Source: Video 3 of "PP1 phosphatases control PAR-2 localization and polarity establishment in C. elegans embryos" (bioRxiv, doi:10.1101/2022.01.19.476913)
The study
The authors ask whether the PP1 phosphatase catalytic subunits GSP-1 and GSP-2 act on the polarity protein PAR-2 in one-cell C. elegans embryos, alongside the kinase PKC-3, which phosphorylates PAR-2. They combine RNAi, mutants and live imaging.

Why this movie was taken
It tests depletion of GSP-1, which is 85% identical to GSP-2 in sequence, in control embryos and in a temperature-sensitive pkc-3 mutant. Four panels, one embryo each: top row gfp::par-2, bottom row pkc-3(ne4246); gfp::par-2; left column ctrl(RNAi) (empty feeding vector), right column gsp-1(RNAi). Worms were fed RNAi bacteria at 24°C. Green is GFP-tagged PAR-2; brightness shows where the protein is and how much there is. Midplane fluorescence images, one every 10 s, starting in the early polarity establishment phase and covering the first division. No clock is printed, and frames are repeated in the file. Anterior is left, posterior right. Scale bar 5 µm.

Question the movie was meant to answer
Where is PAR-2 in each of the four conditions over time, and does gsp-1(RNAi) change this in either genetic background?

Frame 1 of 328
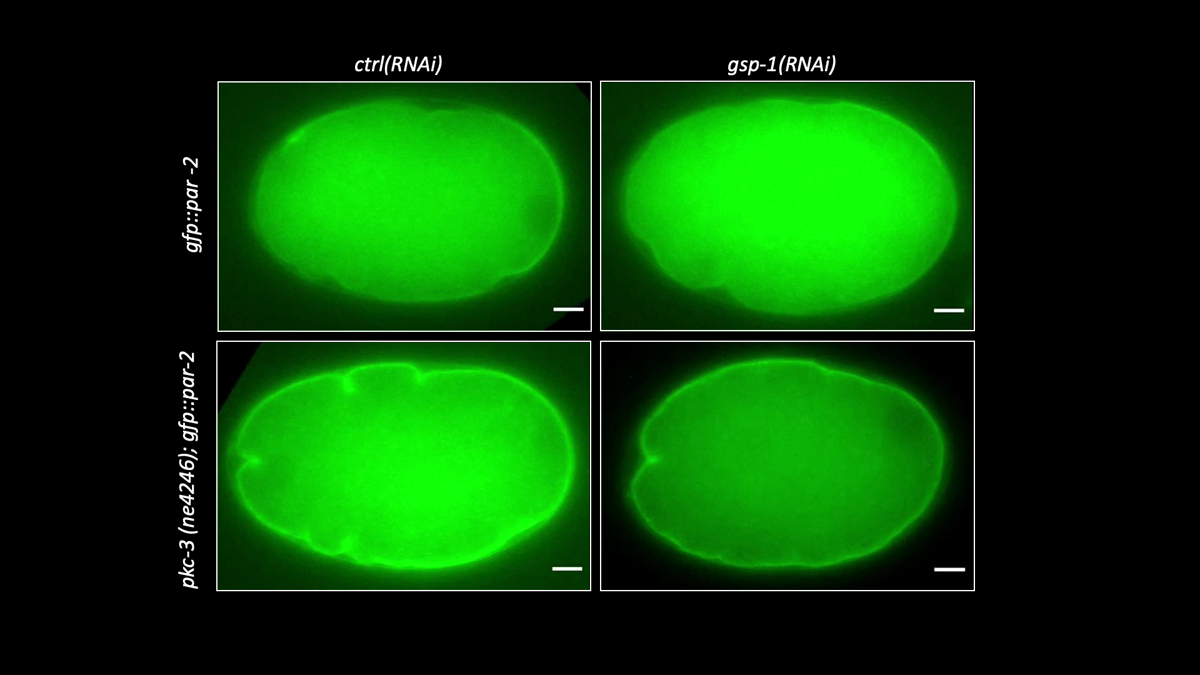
The one-cell C. elegans embryo is setting up its anterior-posterior axis by dividing its cortex between opposing PAR proteins. In known wild-type biology, PKC-3, with PAR-6 and PAR-3, phosphorylates PAR-2 and keeps it off the anterior membrane. The sperm-derived centrosome then triggers anterior-directed actomyosin flow, and PAR-2 loads onto the posterior membrane. If a PP1 phosphatase reverses that phosphorylation, losing it should weaken PAR-2 loading in normal embryos. In the pkc-3 mutant it should instead help clear PAR-2 from the anterior, provided some kinase activity remains. The movie asks whether GSP-1 is that phosphatase or whether its close relative GSP-2 suffices.

Both embryos with normal PKC-3 still hold most PAR-2 in the cytoplasm. The control has a thin posterior rim beside a GFP-poor round area, probably the male pronucleus, so loading has started. It also carries a short bright patch on the anterior cortex. Wild-type PAR-2 gathers transiently over the meiotic spindle (PMC4154684), so this is probably that remnant. The gsp-1(RNAi) embryo has at most a trace of posterior rim, and its cytoplasm partly saturates the display.

Both pkc-3 mutants carry PAR-2 around the whole circumference, anterior included, as expected when PKC-3 cannot exclude it. Cortical folds show that actomyosin is contracting; PAR-2 looks brighter there partly because membrane is doubled.

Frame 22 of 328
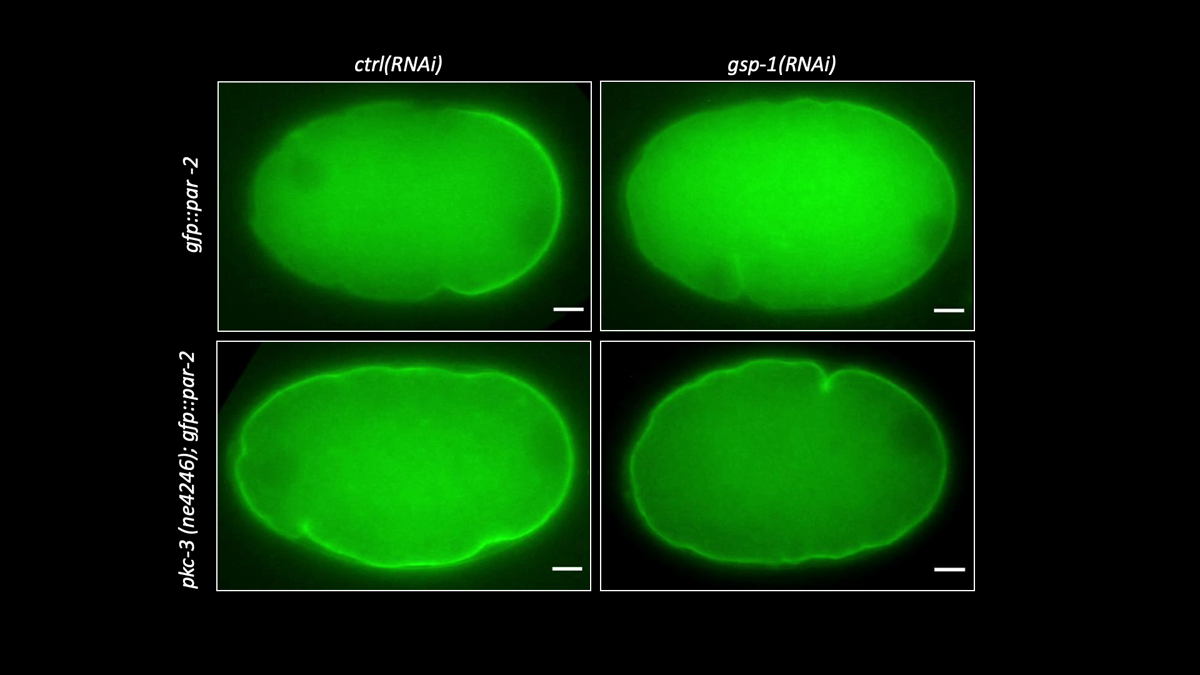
The control embryo is consolidating its posterior domain: PAR-2 has brightened on the posterior membrane and now stops at a clear edge about 70% of the way from the anterior pole, so it occupies roughly a third of the cortex. Anterior-directed actomyosin flow and PKC-3 exclusion from the anterior probably set that edge. The rim rises above the cytoplasm beside it, so this is real loading. The anterior PAR-2 patch persists for about 50 s and is then abruptly gone, in the same image in which a GFP-poor female pronucleus appears beneath its site. The whole embryo changes in that step, so refocusing probably explains the sudden loss, and clearing by PKC-3 cannot be timed here.

The gsp-1(RNAi) embryo has not built a comparable domain. Its posterior rim remains barely detectable, even beside the now clearer male pronucleus. Its cortex still contracts, folding next to another GFP-poor area, probably the female pronucleus. Weak loading would fit GSP-1 opposing PKC-3, but this embryo may simply be younger.

Both pkc-3 mutants keep PAR-2 around the whole membrane. Folds relax in the mutant control, while the GSP-1-depleted mutant loses its anterior fold and forms one deep ingression. With PKC-3 impaired, PAR-2 therefore remains cortical despite gsp-1(RNAi).

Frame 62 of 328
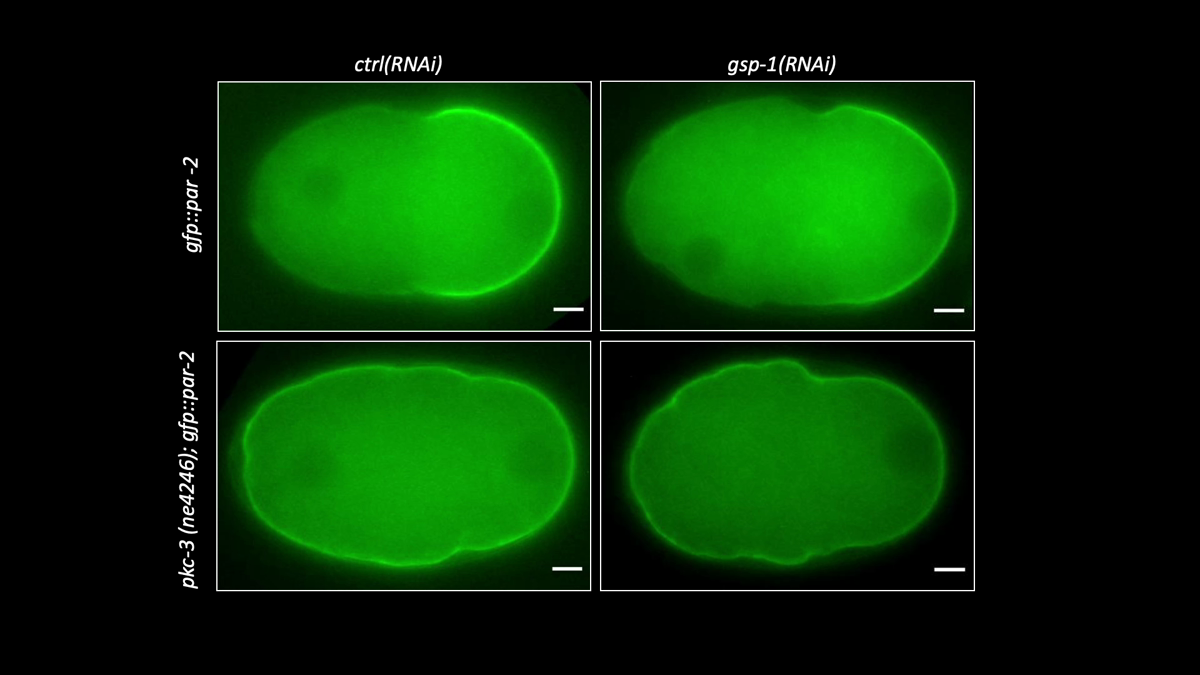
The gsp-1(RNAi) embryo has now polarised PAR-2. Its posterior rim strengthens gradually, then stands out once a mid-embryo ingression deepens and begins to relax, with PAR-2 behind that furrow and little ahead of it. Its weak early rim was therefore probably mostly a matter of age. GSP-1 depletion does not prevent domain formation here, perhaps because GSP-2 suffices, though residual GSP-1 is possible. The domain covers about 40% of the cortex, slightly less than the control's, and is dimmer.

The control brightens its domain and pushes the edge well forward, from about 70% to about 57% of the way from the anterior pole, so PAR-2 now covers nearly half the cortex. Continued cortical flow and PAR-2 loading against retreating anterior PARs probably drive this growth over some two minutes. Its female pronucleus moves inward. In both embryos, the stronger posterior interior signal may partly be out-of-focus cortical PAR-2.

Both pkc-3 mutants retain PAR-2 around the whole membrane. The GSP-1-depleted mutant holds its deep ingression, then relaxes it into shallow undulations, so contractility continues without PAR-2 clearing anteriorly. Overall dimming probably includes bleaching.

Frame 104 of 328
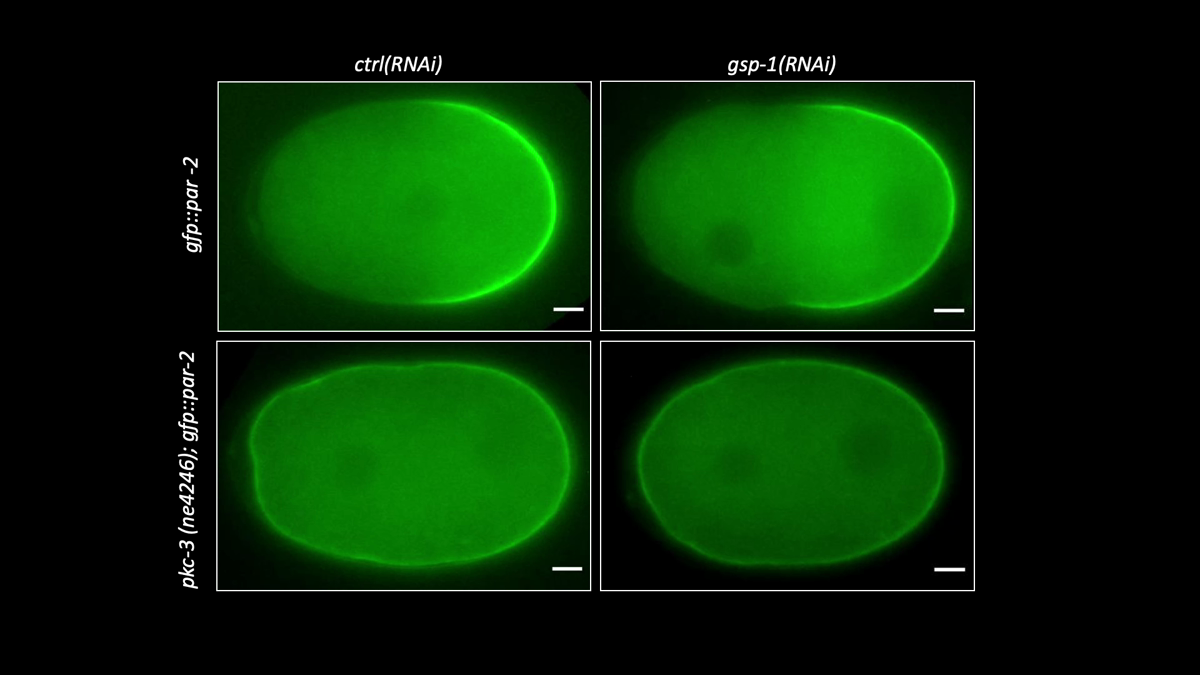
The control embryo is passing from establishment into maintenance: its pseudocleavage furrow relaxes, yet PAR-2 stays on the posterior half of the membrane, so the domain no longer needs the constriction. In other work, mutual PAR antagonism holds the boundary at this stage. Its female pronucleus creeps inward, then moves quickly to just past mid-embryo, probably pulled by dynein along microtubules from the sperm centrosomes to meet the male pronucleus.

The gsp-1(RNAi) embryo runs later. Its furrow deepens again before smoothing, and its pronuclei remain apart, the male now enlarged and leaving the posterior cortex. Its PAR-2 rim strengthens and its edge advances, mostly along one flank, so the domain grows from about 41% to about 46% of the cortex and matches the control's. That weakens the case that GSP-1 is required. The rim is still dimmer than the control's, but the age difference prevents a firm comparison.

Both pkc-3 mutants lose most mid-embryo folds, and the GSP-1-depleted mutant's pronuclei approach each other. PAR-2 still surrounds both embryos, so gsp-1(RNAi) does not restore anterior exclusion here. In the GSP-1-depleted mutant, the posterior rim, earlier a little weaker than the anterior one, catches up and slightly passes it.

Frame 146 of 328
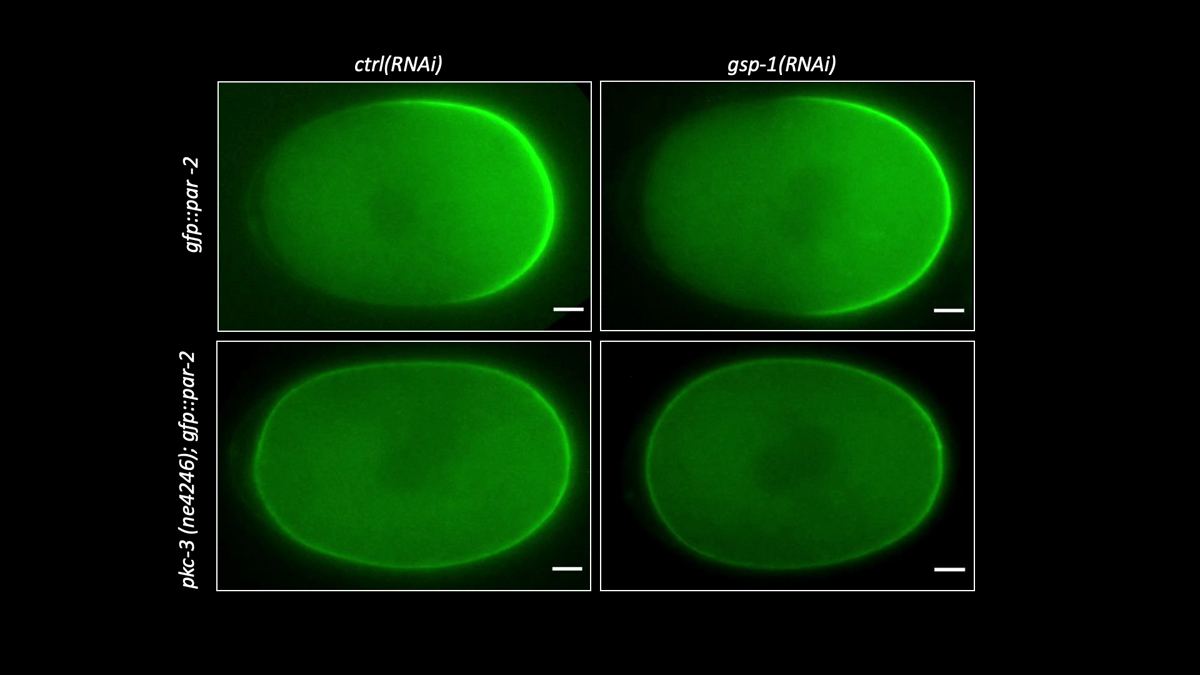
All four embryos have brought their pronuclei together near the middle, so stage now confounds the comparison less. In the gsp-1(RNAi) embryo the female pronucleus drifts, then quickly reaches the advancing male in the posterior half, and the pair moves toward mid-embryo. Small PAR-2 patches flank the meeting site for about a minute and are probably centrosomal asters. The control's pronuclear region makes a similar move to the centre, as expected if dynein pulls on microtubules to centre the pronuclei and centrosomes.

The gsp-1(RNAi) embryo's PAR-2 rim brightens to the control's level, with the anterior still clear. Its earlier dimness therefore mostly reflected age, and GSP-1 appears dispensable for both loading and maintenance here, subject to depletion efficiency. The control's domain keeps its share of cortex but becomes clearly oblique, reaching mid-embryo on one flank and only the posterior quarter on the other.

Both pkc-3 mutants keep PAR-2 around the circumference, but it is no longer even: the posterior rim brightens until it is about 1.5 times the anterior one. Residual activity of the mutant kinase, or PAR-2 delivery near the sperm centrosomes, could cause this; embryo tilt may add to it. It arises with or without gsp-1(RNAi), so GSP-1 loss is not the cause. Their pronuclei meet nearer mid-embryo, in line with weakened polarity.

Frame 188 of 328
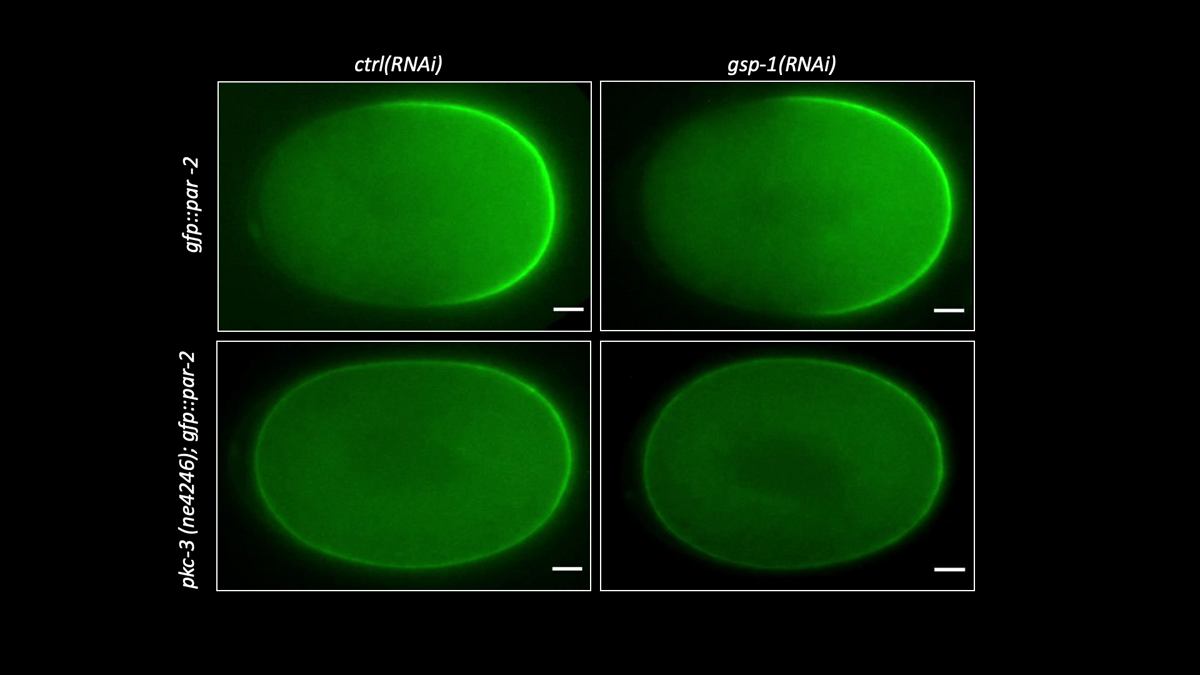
The embryos are moving from pronuclear centring into mitosis, and each holds its PAR-2 pattern through the transition. The control loses its distinct GFP-poor pronuclear area first, probably because the nuclear envelopes become permeable and cytoplasmic PAR-2 mixes in. The gsp-1(RNAi) embryo keeps its area a little longer, then shows only a vague, lengthened one, so it still runs slightly behind.

In the pkc-3 mutants, the GFP-poor area first becomes rounder, then stretches along the long axis late in the interval, lying somewhat oblique and clearest in the GSP-1-depleted mutant. This is probably the assembling spindle and surrounding region, which excludes some GFP::PAR-2. Rough alignment with the long axis therefore does not require a bounded posterior PAR-2 domain; cell shape may help orient it.

Both embryos with normal PKC-3 hold PAR-2 on about 43% of the cortex. The gsp-1(RNAi) domain becomes oblique, as the control's already is, without losing area, so GSP-1 depletion does not destabilise maintenance into mitosis. Both mutants still carry PAR-2 all around and keep a brighter posterior rim, about 1.5 to 1.7 times the anterior one. The gradual dimming, shared by all four, probably reflects bleaching.

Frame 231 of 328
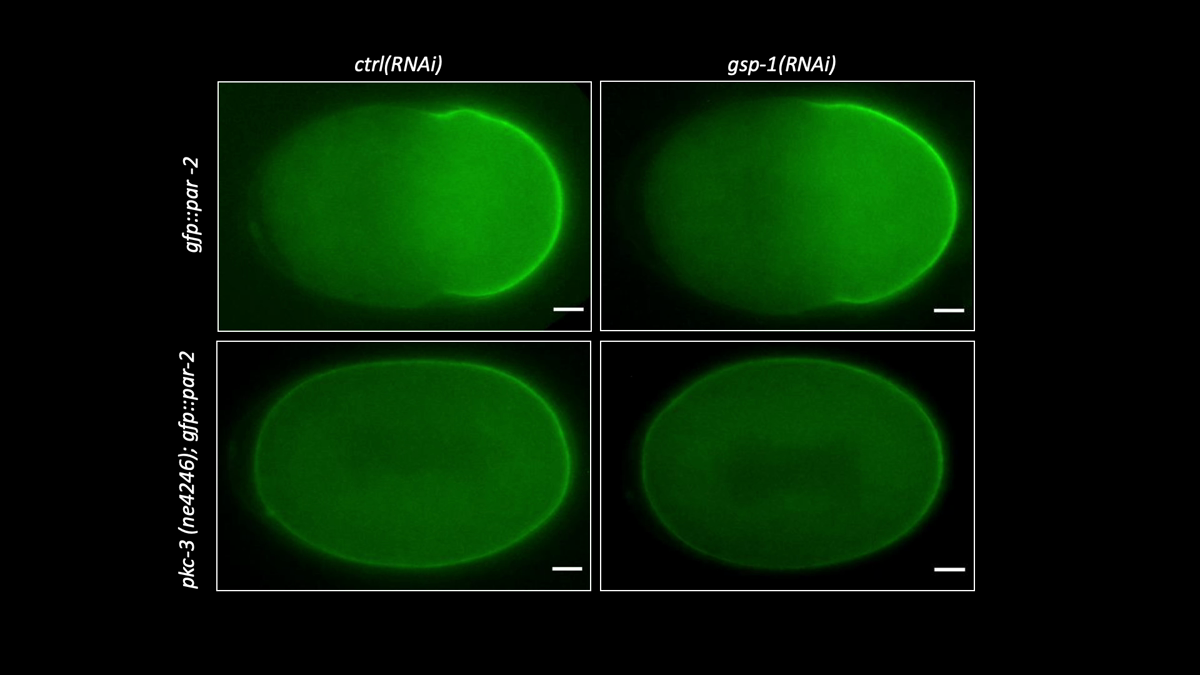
The two embryos with normal PKC-3 are starting an asymmetric cytokinesis. Each indents posterior to mid-embryo, near the front edge of its PAR-2 domain, so the posterior daughter should be smaller and inherit most cortical PAR-2. Before that, the oblique domains straighten: PAR-2 withdraws posteriorly on the flank where it reached furthest forward and advances on the other, leaving its share of cortex steady near 45%. Cortical flow toward the forming furrow could square the boundary to it. RhoA-driven actomyosin, positioned by an off-centre anaphase spindle, probably explains the furrow; a faint lengthwise GFP-poor band reaching into the gsp-1(RNAi) embryo's posterior half may be that spindle. The posterior interior signal also sharpens into a step, which may partly be out-of-focus cortical PAR-2.

The gsp-1(RNAi) embryo begins furrowing within about 30 s of the control and at a similar relative position, so its earlier lag has largely closed. GSP-1 depletion therefore leaves both PAR-2 asymmetry and off-centre furrow placement intact here.

Both pkc-3 mutants keep PAR-2 all around, brighter posteriorly, and show no clear furrow. Their GFP-poor central region lengthens into a blunt-ended block, clearest in the GSP-1-depleted mutant, where it swings from about 20 degrees oblique into line with the long axis. It is probably an elongating spindle that stays near the centre, consistent with weakened polarity.

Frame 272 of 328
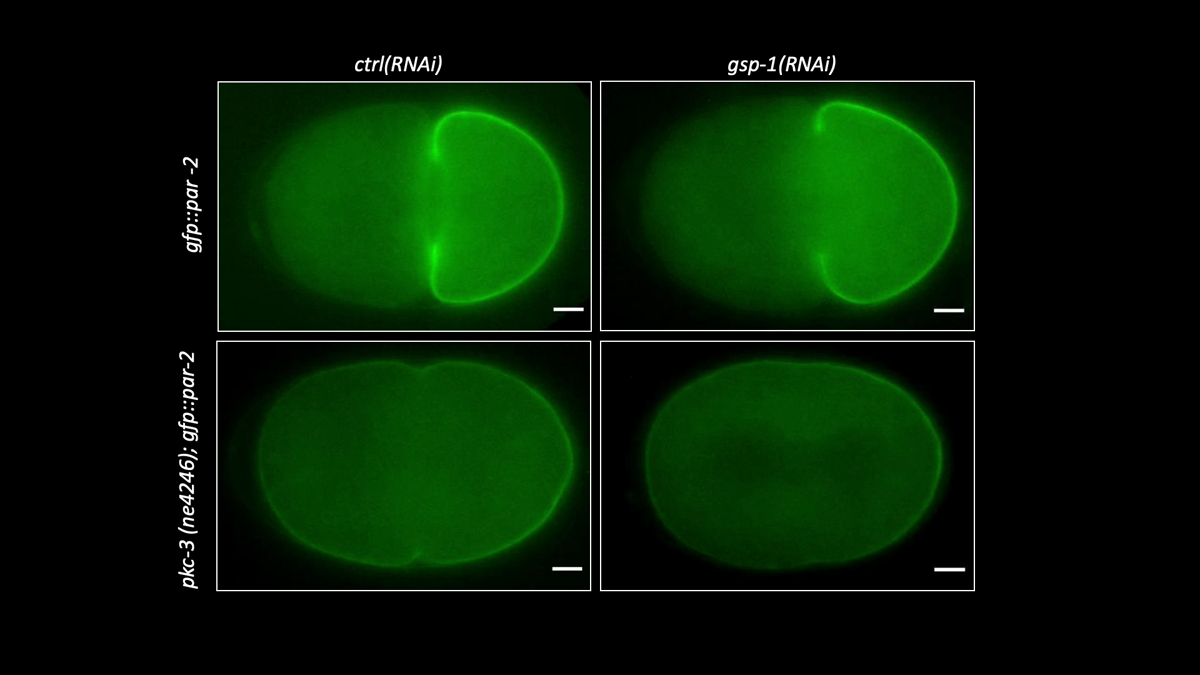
The two embryos with normal PKC-3 cleave asymmetrically, their furrows carrying PAR-2 inward almost entirely on the posterior daughter's side. The control's furrow deepens steadily from both sides to leave a gap of about 40% of the embryo's width. Its bright tips could reflect cortical flow concentrating PAR-2 or membranes stacked in the focal plane; the faint line bridging them is probably out-of-focus furrow. The gsp-1(RNAi) recording stops about 40 s before the control's. At its last image the gap is about 56% of embryo width in both embryos, and both furrows sit about 57-58% of the way from the anterior pole. The two are therefore furrowing in step, and GSP-1 depletion leaves asymmetric inheritance of cortical PAR-2 intact here.

The pkc-3 control only now furrows, close to mid-embryo and with PAR-2 on both sides, predicting near-equal daughters. In the GSP-1-depleted mutant, the GFP-poor central region tilts one way, swings about 25 degrees to the other within some 20 s, then levels and becomes two-lobed. This fits an anaphase spindle rocking and its ends separating, probably under dynein-dependent cortical pulling. It has at most a slight mid-embryo indentation. PAR-2 remains circumferential but dimmer, still stronger posteriorly.

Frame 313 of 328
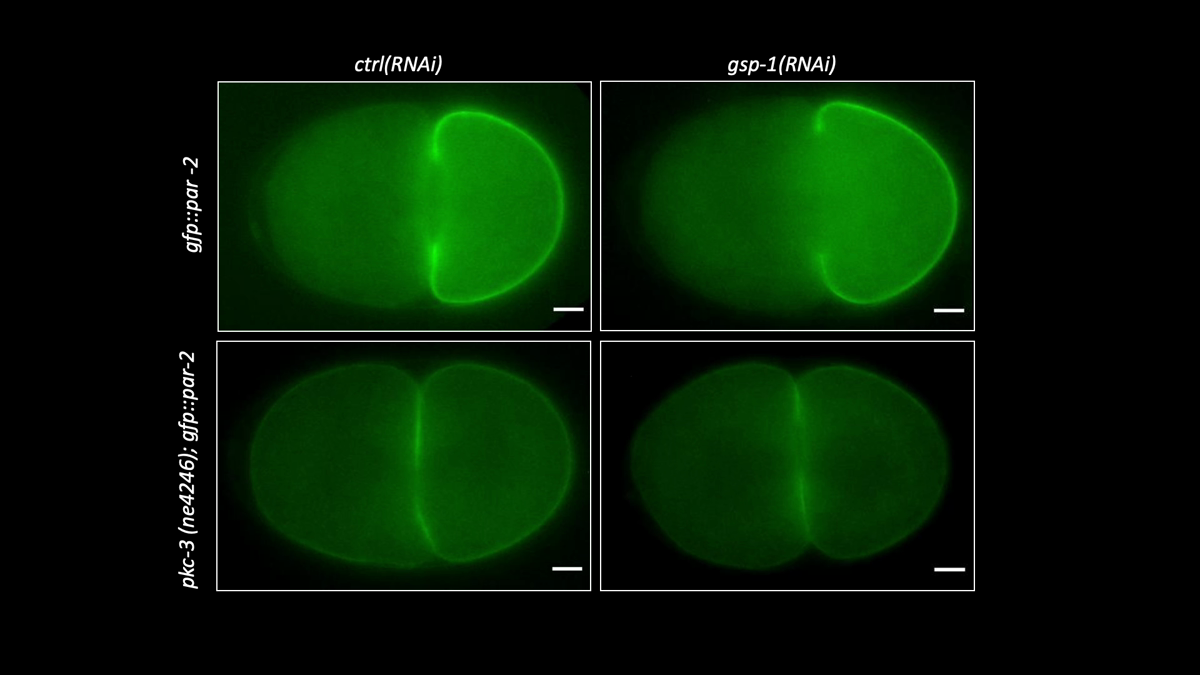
Both pkc-3 mutants cleave close to the middle, and each forming daughter has a faint PAR-2 rim. The mutant control's furrow ingresses faster from one side, and the two arms meet just behind mid-embryo, about 52% of the way from the anterior pole, leaving the anterior daughter slightly larger (about 54% of the area). The GSP-1-depleted mutant starts later with shallow indentations on both sides. One arm then leads, and the arms come close at a similar position, with the middle of the partition still diffuse. Unilateral furrowing is usual in C. elegans zygotes and depends on anillin (PMC12013513), so GSP-1 loss need not explain it. The new partitions look bright largely because two PAR-2-bearing membranes lie together. The GSP-1-depleted mutant's GFP-poor lobes move apart into the two halves, probably marking separating spindle ends and chromosomes. The posterior rim's advantage fades in both embryos, though cytoplasm and bleaching now limit its measurement.

Thus gsp-1(RNAi) restores neither PAR-2 asymmetry nor clearly unequal division when PKC-3 is impaired. The two embryos with normal PKC-3 are held on their final recorded images, so nothing can be read about closure there. Across this movie, GSP-1 appears dispensable for PAR-2 localisation, with GSP-2 perhaps sufficing.

